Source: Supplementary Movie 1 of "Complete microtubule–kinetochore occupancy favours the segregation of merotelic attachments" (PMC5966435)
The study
The authors ask why each human kinetochore (the protein complex that links a chromosome to the spindle) binds many microtubules. They treat cultured human cells with low doses of the microtubule-targeting drug BAL27862 and compare them with cells given only the solvent, DMSO.

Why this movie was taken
It is the DMSO control example for automated tracking of sister kinetochores; a matching movie shows a drug-treated cell. One live hTert-RPE1 cell (non-cancerous human retinal pigment epithelial line), described as in metaphase, expresses GFP-CENPA, which marks centromeres/inner kinetochores as bright spots. Chromosome arms, microtubules and spindle poles are not labelled. Single greyscale panel. For tracking, 3D stacks (0.5 µm steps) were taken every 15 s for 15 min and deconvolved; how the stack is displayed here is not stated. The printed clock runs from -03:00 to 12:00 (min:s); what time zero marks is not stated for this movie. Scale bar 5 µm.

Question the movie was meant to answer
How do the kinetochores move, and how are they arranged relative to one another over time, in a control cell?

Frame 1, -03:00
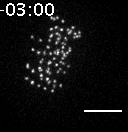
Each chromosome in this dividing RPE1 cell carries two sister kinetochores, built on CENP-A chromatin, which GFP-CENPA marks as spots. Human kinetochores normally bind bundles of many microtubules. When sisters attach to opposite poles they are bi-oriented: growing and shrinking microtubule ends move them back and forth, while the centromeric chromatin between them resists being stretched. In other work on human cells, this makes sister pairs oscillate about the spindle equator and "breathe" as their spacing changes. Tracking will measure both here, giving the solvent-only baseline for judging low-dose BAL27862.

At this moment the kinetochores form a broad, oblique band about 9–10 µm long and several micrometres across, so the chromosomes are gathered but not in a thin plate. Many bi-oriented chromosomes are probably present: along one flank, likely sister pairs sit roughly 0.8–1.2 µm apart, and their axes run mostly across the band, as expected if the unlabelled spindle poles lie on either side. In the crowded centre, sisters cannot be assigned by eye. The band's breadth could reflect chromosomes still aligning, oscillation away from the equator, or a plate tilted relative to the viewing direction. One frame cannot distinguish these or show which way any pair is moving.

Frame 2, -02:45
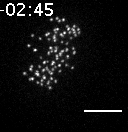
Kinetochores moved substantially in only 15 s, and neighbouring chromosomes moved differently, as expected if each has its own dynamic microtubule attachments. The clearest case is a likely sister pair on the outlying flank. It moved about 0.6 µm outward, roughly along its own axis and away from the band, while the likely pair beside it, nearer the band's upper end, moved only about 0.2 µm. The outward-moving pair also seems to widen, from about 0.8 to 1.0 µm. That would fit shortening microtubules pulling the leading sister ahead of its partner and stretching the centromere, although tilt in depth could also change the apparent spacing.

Not all the motion is individual. Many kinetochores at the lower end moved about 0.5 µm in a similar direction, suggesting drift or rotation of the spindle or cell, which must be subtracted before interpreting oscillations. The band remains broad, with no clear progress toward a tighter plate. In the crowded centre, spot identities are uncertain, and one step cannot establish oscillation.

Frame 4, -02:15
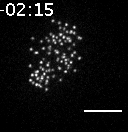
The likely sister pair on the outlying flank has reversed. It hardly moved for 15 s, then shifted about 0.6 µm in the next 15 s, and its spacing fell from about 1.0 to 0.8 µm, as if the centromere relaxed when the pair changed direction. Its neighbour nearer the upper end also shifted about 0.4 µm toward the lower end, so much of this step is shared. Only some 0.2 µm of the outlying pair's motion is its own, directed toward the band. The neighbour meanwhile widened slightly, from about 1.1 to 1.2 µm. Centromere tension therefore probably varies independently between chromosomes, though tilt in depth could mimic these small changes.

The shared motion is not simple drift. Some kinetochores on opposite flanks moved about 1 µm in 30 s, while others moved less or in different directions, so the spindle may be rotating or tilting. The kinetochores remain spread over several micrometres, with no tighter plate.

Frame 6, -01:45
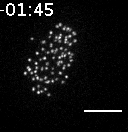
The outlying pair now runs inward: its inner sister travels about 1.3 µm in 30 s and its outer sister about 1.0 µm, so their spacing grows steadily from 0.8 to 1.0 to 1.2 µm. After the relaxation at reversal, this is the expected restretching: the leading sister is probably pulled by shortening microtubules while its partner lags and resists through the centromere. The neighbouring pair's outer kinetochore hardly moves, so simple drift cannot explain the run, and about 2–2.5 µm/min is comparable with chromosome oscillations in other human cells.

On the opposite flank, a likely same kinetochore moves about 1 µm inward, and the band's middle narrows from roughly 6 to 4.5 µm across. The spread of the array as a whole hardly changes, so this is not yet alignment: individual runs that coincide in the middle, or spindle rotation, could narrow it in projection. The lower end meanwhile spreads outward and its compact cluster loosens, so the kinetochores are not yet tightening into one plate.

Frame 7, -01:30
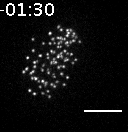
The outlying pair has probably reversed again. Both sisters move about 0.65 µm outward along their own axis, roughly 2.6 µm/min, while the neighbouring pair's outer kinetochore shifts only about 0.15 µm, slightly the other way. A switch this coordinated suggests that one sister's microtubules began shortening as its partner's grew. This time the spacing stays near 1.1–1.2 µm. Any relaxation at the turn was either too brief for 15 s sampling or absent, so relaxation need not show at every reversal.

Several kinetochores on the opposite flank also shift about 0.6 µm outward, so simple drift cannot explain both sides. The band's middle widens from about 4.5 to 5.7 µm, so the narrowing I noted before was not lasting alignment. Individual oscillations could produce this, but a spindle turning in depth could also push both flanks apart in projection. At the lower end, two bright kinetochores move 0.5 µm toward the outlying flank while another moves the opposite way, spreading that group further.

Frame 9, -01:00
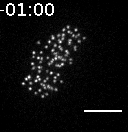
Kinetochores on both flanks now move inward together, so the broad arrangement becomes slimmer again. On the outlying flank, the isolated kinetochore nearest the upper end moves about 0.6 µm inward, then 0.3 µm. Its likely sister moves only about 0.2 µm at first, so their spacing falls from roughly 1.5 to 1.1 µm, then stays there as both continue inward. The outer sister's microtubules probably began growing before its partner moved appreciably, letting the stretched centromere recoil; tilt in depth could also shorten the apparent spacing.

Likely matches on the opposite flank also move inward, mainly in the second 15 s, by roughly 0.6–1 µm. The middle narrows from about 5.7 to 4.6 µm while the length stays near 9.7 µm. Because it narrowed and rewidened before, this is not yet evidence of lasting alignment. Oscillations that happen to coincide, or spindle tilting, could explain it; the latter cannot be excluded here. Fast steps leave several kinetochore identities uncertain, including at the lower end.

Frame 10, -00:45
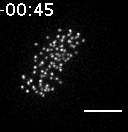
The isolated likely sister pair nearest the upper end has probably reversed and is being carried outward. Both kinetochores move about 0.4 µm while their spacing stays near 1.2 µm. Against the neighbouring kinetochores, which move the other way, the pair's own displacement is nearer 0.6–0.7 µm, almost exactly along its axis. This suggests shortening microtubules at the leading sister and growth at its partner. The pair ran inward for about 30 s before this turn, not far from the half-period of roughly 40 s reported for RPE1 cells, whose full oscillation takes about 84 s (PMC12935310). It is a single reversal, seen at 15 s sampling and in a different pair from the one I followed at first, so it does not establish a rhythm.

Much of the remaining motion is shared. Likely pairs lower on the same flank, two lower-end kinetochores and those at the upper end all shift about 0.6 µm in nearly the same direction, while the lower tip hardly moves. Simple drift would carry every kinetochore equally, so chromosomes or parts of the spindle are moving relative to one another; tilting could contribute, but the array keeps its overall length. The kinetochores remain widely spread.

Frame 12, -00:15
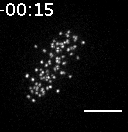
A likely sister pair at the lower tip, on the outlying flank, makes the clearest run. Both kinetochores travel about 1.3–1.5 µm in 30 s, mostly along their own axis toward the opposite flank, while their spacing stays near 0.7–0.9 µm. Such coordinated movement fits growth at one sister's microtubules matching shortening at the other's. The bright likely pair just above diverges from it, and its outer kinetochore later closes on its sister (about 1.1 to 0.9 µm), probably as centromere stretch relaxes.

In the second 15 s, kinetochores at the upper end, opposite flank and lower tip shift roughly 0.5–0.8 µm in a similar direction, so part of the run is shared. Both flank pairs move only 0.1–0.3 µm, which again suggests that the spindle turns or tilts while chromosomes move individually.

The isolated pair nearest the upper end moves little, about 0.25 µm outward and then 0.2 µm back. It may be turning inward again, but these steps are no larger than the shared motion, so a regular oscillation is not established. Kinetochores still lie well outside the crowded band.

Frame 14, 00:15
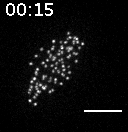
Sister kinetochores on both flanks relax as they head inward, while chromosomes beside them run the other way. The isolated outer kinetochore moves about 0.5 then 0.3 µm inward; its likely sister moves only 0.25 µm at first, then follows, and spacing drops from about 1.3 to 1.0 µm. This repeats the earlier pattern. The outer, previously leading sister's microtubules may have switched to growth first, as in about 54% of reversals in HeLa cells. But both sisters had already begun edging inward, and after reversals started by the trailing sister, centromeres also relax during the next run (PMC4764575). Samples 15 s apart cannot tell these routes apart.

Just below, two kinetochores, probably from different chromosomes, shift about 0.9–1 µm outward and toward the upper end in 15 s, then nearly stop. Such opposed motion argues against simple drift, although the fast step makes their identities uncertain.

On the opposite flank near the lower end, a likely pair closes from 1.1 to 0.7 to 0.4 µm while its axis rotates. Centromere recoil may contribute, but 0.4 µm probably includes tilting in depth. The array narrows from roughly 6 to 5 µm, again not proof of lasting alignment.

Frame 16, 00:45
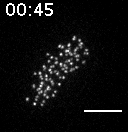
The kinetochore array shifts as a unit while sister pairs stretch or relax independently. Almost the whole array moves about 0.7 µm toward the opposite flank, nearly all of it in the second 15 s, and the upper end moves most, nearly 1 µm. The long axis turns by no more than a degree or two, so this is mainly a displacement of the plate, by movement of the spindle, the cell or the stage. The lower tip is the exception and barely moves, so those chromosomes lag behind the rest.

On the outlying flank, the outer kinetochore that had run outward and stopped now moves inward by about 0.6 then 0.8 µm, the second step largely shared with the array. Its likely sister lags at first, so their spacing falls from 1.1 to about 0.6 µm. That probably combines centromere recoil after reversal with some tilt. The likely pair at the lower tip instead opens from about 0.8 to 1.0 to 1.15 µm, as its outer kinetochore creeps outward and its partner hardly moves, suggesting centromere stretch.

The middle narrows from about 5 to just under 4 µm, the slimmest yet. Alignment is possible, but the earlier rewidening means it must persist to be convincing.

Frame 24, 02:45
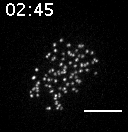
Sister chromatids have probably begun to separate, after a spell as a compact metaphase plate. The band fell to its slimmest at 01:00, with a waist of roughly 3 µm, and stayed about 4 µm across until 02:15. The earlier slimming of the band's middle had reversed within 15 s; this one lasted over a minute, so real tightening of the plate is likely. In other RPE1 cells the plate also thins late in metaphase, mainly because oscillating sisters centre on it (PMC12935310), although tilt could contribute here.

From 02:15 both flanks move apart together, and the middle widens from about 4 to 5 to 6 µm by 02:45 while the length stays near 9–9.5 µm. From 02:30 to 02:45, likely matched kinetochores on opposite flanks move outward by about 0.5–0.7 µm. At the lower end they already form two groups of similar number with a notch of about 1 µm between them, though the centre is still filled. A plate rolling toward the viewer could widen the band, but would not obviously split one end. Early anaphase fits better, presumably after cohesin was cut, which this marker cannot report. Many spots 0.4–0.6 µm apart may therefore be neighbours rather than sisters.

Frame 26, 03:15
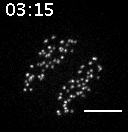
The cell has entered anaphase: sister chromatids have let go of each other and are being carried toward opposite sides. The filled centre at 02:45 opens into a gap of roughly 1–2 µm at 03:00, widest at the lower end, and 2.5–3 µm at 03:15. Two parallel sets of kinetochores now lie with their centres about 5 µm apart and no obvious laggard between them. At 03:00 a few kinetochores still sat on the inner side of their set, so the front was ragged rather than stalled.

In other human cells, satisfying the spindle checkpoint activates APC/C, which frees separase to cut cohesin; this near-simultaneous split fits that switch. The sets part at nearly 5 µm/min, a little over 2 µm/min each. Shortening kinetochore microtubules and spindle elongation probably both contribute: in other RPE1 cells the poles move apart at about 2.4 µm/min in early anaphase (PMC8098747), which would be about half of this. Unlabelled poles prevent separating the two here. Each set still spans about 3–3.5 µm across, so kinetochores do not move in one sharp front. Sister oscillation and breathing measurements must stop before this transition.

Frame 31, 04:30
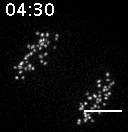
The separated sister chromatids continue through anaphase at a nearly constant rate. The centres of the two kinetochore sets part from about 5 to 10 µm in 75 s, still close to 4 µm/min, perhaps easing slightly at the end. The gap between them widens from about 2.5 to 6.5 µm and contains no kinetochore. The set on the scale-bar side travels farther, about 3 versus 2 µm, which could reflect a shift of the whole spindle rather than stronger pulling.

Each set also shortens end to end, from roughly 8.5–9 to 7–7.5 µm. That fits kinetochore microtubules shortening and drawing chromosomes toward a focused pole. Spindle elongation probably contributes to the separation too, but cannot be measured without pole markers.

Within the other set, a few kinetochores trail a leading file by 1.5–2 µm. One probable trailer advances only about 1 µm, mostly after 04:00. Delayed fibre shortening or opposing attachment could slow it, but it is not stranded.

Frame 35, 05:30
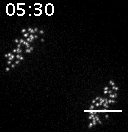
The chromatids keep moving poleward, but more slowly: the centres of the two kinetochore sets part from about 10 to 13 µm in 60 s, under 3 µm/min compared with about 4 before. Kinetochore-fibre shortening is probably running down as chromatids near their poles, leaving more of the motion to spindle elongation, although tilt in depth could also shorten the apparent steps.

The asymmetry has reversed. The set away from the scale bar now travels about 1.7 µm and the other about 1 µm, which supports shifts of the whole spindle over lastingly stronger pulling on one side.

The four or so trailers I noted are catching up, moving roughly 2.4 µm while leading kinetochores in their set move about 1.8 µm. Their lag was therefore temporary, as expected if their fibres are still shortening without persistent opposing attachments. Both sets also contract end to end by about 1 µm, fitting convergence toward focused poles, and no kinetochore remains in the 10 µm gap.

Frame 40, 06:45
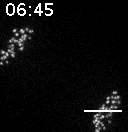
The sister sets are still separating, but anaphase is winding down: kinetochores I can follow in each set move about 1 µm outward along the separation axis in 75 s. Together that is roughly 1.6 µm/min, down from just under 3, bringing the centres to about 15 µm apart. Both sides now contribute about equally, so the earlier alternating asymmetry again looks like spindle shifts rather than unequal pulling. Fibre shortening is probably nearly finished, leaving slow spindle elongation in charge; without pole markers this remains a guess.

The sets keep compacting. Each shortens end to end by about 0.7 µm as its ends move toward one another, and the most detached trailer, near the upper end of the set away from the scale bar, gains about 0.5 µm on the leaders. This fits continued gathering near each pole. The gap, now nearly 13 µm, holds no laggard. Kinetochores are reaching the field edge, so counts and set centres are becoming unreliable.

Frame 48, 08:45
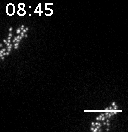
Poleward movement has nearly run out, so this looks like late anaphase, perhaps the start of telophase. In the set away from the scale bar, kinetochores I can follow advance only 0.5–0.8 µm in 2 min, mostly before 07:30, then barely move. The other set's upper tip keeps moving, about 1.5 µm, but largely along the set's own length; roughly 0.8 µm of that adds to separation. Together the sets part at about 0.6–0.7 µm/min, down from 1.6. Kinetochore fibres have probably finished most of their shortening and spindle elongation is slowing. The sideways motion could be compaction, turning of the set or a shift of the cell.

The near-stationary set now resolves into two files about 1 µm apart. This may be a tilted ring or disc of chromosomes, its near and far rims seen separately. If so, some "trailers" I described as catching up were partly a matter of viewing angle. No laggard remains between the sets; nuclear-envelope reassembly and cytokinesis are not visible with this marker.

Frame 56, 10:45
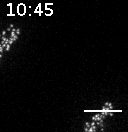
Anaphase separation has almost stopped, so the chromatids are probably in late anaphase or early telophase, with fibre shortening and spindle elongation largely exhausted. Kinetochores I can follow in the set away from the scale bar shift about 1.1 µm and those in the other set about 0.7 µm, but in nearly the same direction. Only about 0.1–0.2 µm of net separation remains over 2 min, near 0.1 µm/min compared with 0.6–0.7 before. Most of the shared shift comes between 10:00 and 10:30, so the whole cell or stage probably moved.

The kinetochores also rearrange within each set. The two files fill in between around 09:30–10:00, then their upper end reopens as a loop around an empty centre; a smaller loop appears at the other set's upper end. This supports tilted rings or discs, perhaps turning in depth, though local chromosome packing could produce it too. Field-edge losses still prevent reliable measures of compaction, and this marker cannot confirm telophase.

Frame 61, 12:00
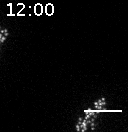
Separation of the sister sets has effectively stopped, as expected in late anaphase or early telophase once kinetochore-fibre shortening and spindle elongation are nearly exhausted. The shared drift that began around 10:00 continues: since 10:45, kinetochores I can follow in the set away from the scale bar travel roughly 1.8 µm and those in the other set about 1.1 µm. Along the separation axis these movements nearly cancel, so the separation shows no clear net gain. They differ sideways by about 1 µm, which suggests that the dividing cell shifts and its axis turns by a few degrees; stage drift alone would not turn it.

The scale-bar-side set still rearranges. Its upper loop fills into a compact group, while two files around an empty centre become clearer lower down, consistent with a tilted ring turning in depth. The other set has largely left the field, so its compaction cannot be judged. The visible space between the sets still contains no lagging kinetochore, and this marker cannot show cytokinesis or nuclear-envelope reformation.

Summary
Each chromosome's two sister kinetochores, marked by GFP-CENPA, are held together by cohesin and pulled toward opposite poles by microtubules that grow and shrink. From -03:00 to about 00:45, likely sister pairs ran in and out at roughly 2–3 µm/min. Some reversed within 30 s, and their spacing varied between about 0.8 and 1.5 µm, as expected if centromeres stretch and relax. The array's long axis also turned by about 10°, and the array slimmed from about 6 µm across to about 4 µm (waist about 3 µm) by 01:00. It stayed slim until 02:15.

The array widened from 02:15 to 02:45, with one end already splitting, probably as anaphase began. The gap at 03:00 and 03:15 showed that sisters had separated, presumably after separase cut cohesin. The two sets parted at nearly 5 µm/min at first and about 4 µm/min until 04:30, then slowed to under 3 by 05:30, about 1.5 by 06:45, about 0.6 by 08:45 and almost nothing by 10:45. This decline fits kinetochore fibres finishing their shortening and spindle elongation fading. No laggard was visible between the sets.

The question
In this control cell, kinetochores move individually and in pairs before anaphase. Neighbouring chromosomes run in different directions, and some spacing falls around reversals (-02:15, -01:00, 00:15) or grows during a run (-01:45). Likely sister axes lie mostly across the band at first. From 03:00 kinetochores form two parallel sets that separate, compact and later appear as files or loops.

The movie answers the question partly. Frames from 03:00 to 06:45 show the anaphase arrangement clearly. Metaphase oscillation and spacing are only suggested: no pair was followed through a regular rhythm, because crowding, 15 s sampling, spindle movement and tilt leave identities and true 3D distances uncertain. It cannot show drug effects alone. The matching drug-treated cell kept a narrower, steadier array and also entered anaphase, but one cell each proves nothing.

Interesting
First, the array slims and stays slim for over a minute before anaphase (01:00–02:15). In other RPE1 cells the plate thins late in metaphase, mainly because oscillating sisters centre on it (PMC12935310), so the same may happen here; tilt is an alternative. Confidence is moderate. 3D plate thickness and sister tracks from this cell, aligned to anaphase onset, would test it.

Second, some chromatids trail their set by 1.5–2 µm, then catch up by 05:30. Short-lived opposing attachments or late fibre shortening could cause this, and in RPE1 cells most kinetochores that lag in anaphase are corrected within minutes (PMC8629432). But a tilted ring could mimic it. Confidence is low to moderate. 3D tracks with labelled poles and microtubules would separate these explanations.

Third, the array turns slowly and shifts before anaphase (about 0.7 µm in one step by 00:45), and the sets' travel alternates afterwards (scale-bar side farther to 04:30, the other side to 05:30). This could reflect cortical forces repositioning the spindle. I am fairly confident of the turning and shifting but not of their cause. Imaging poles, cell outline and cortical dynein, with a fixed reference for stage drift, would test it.

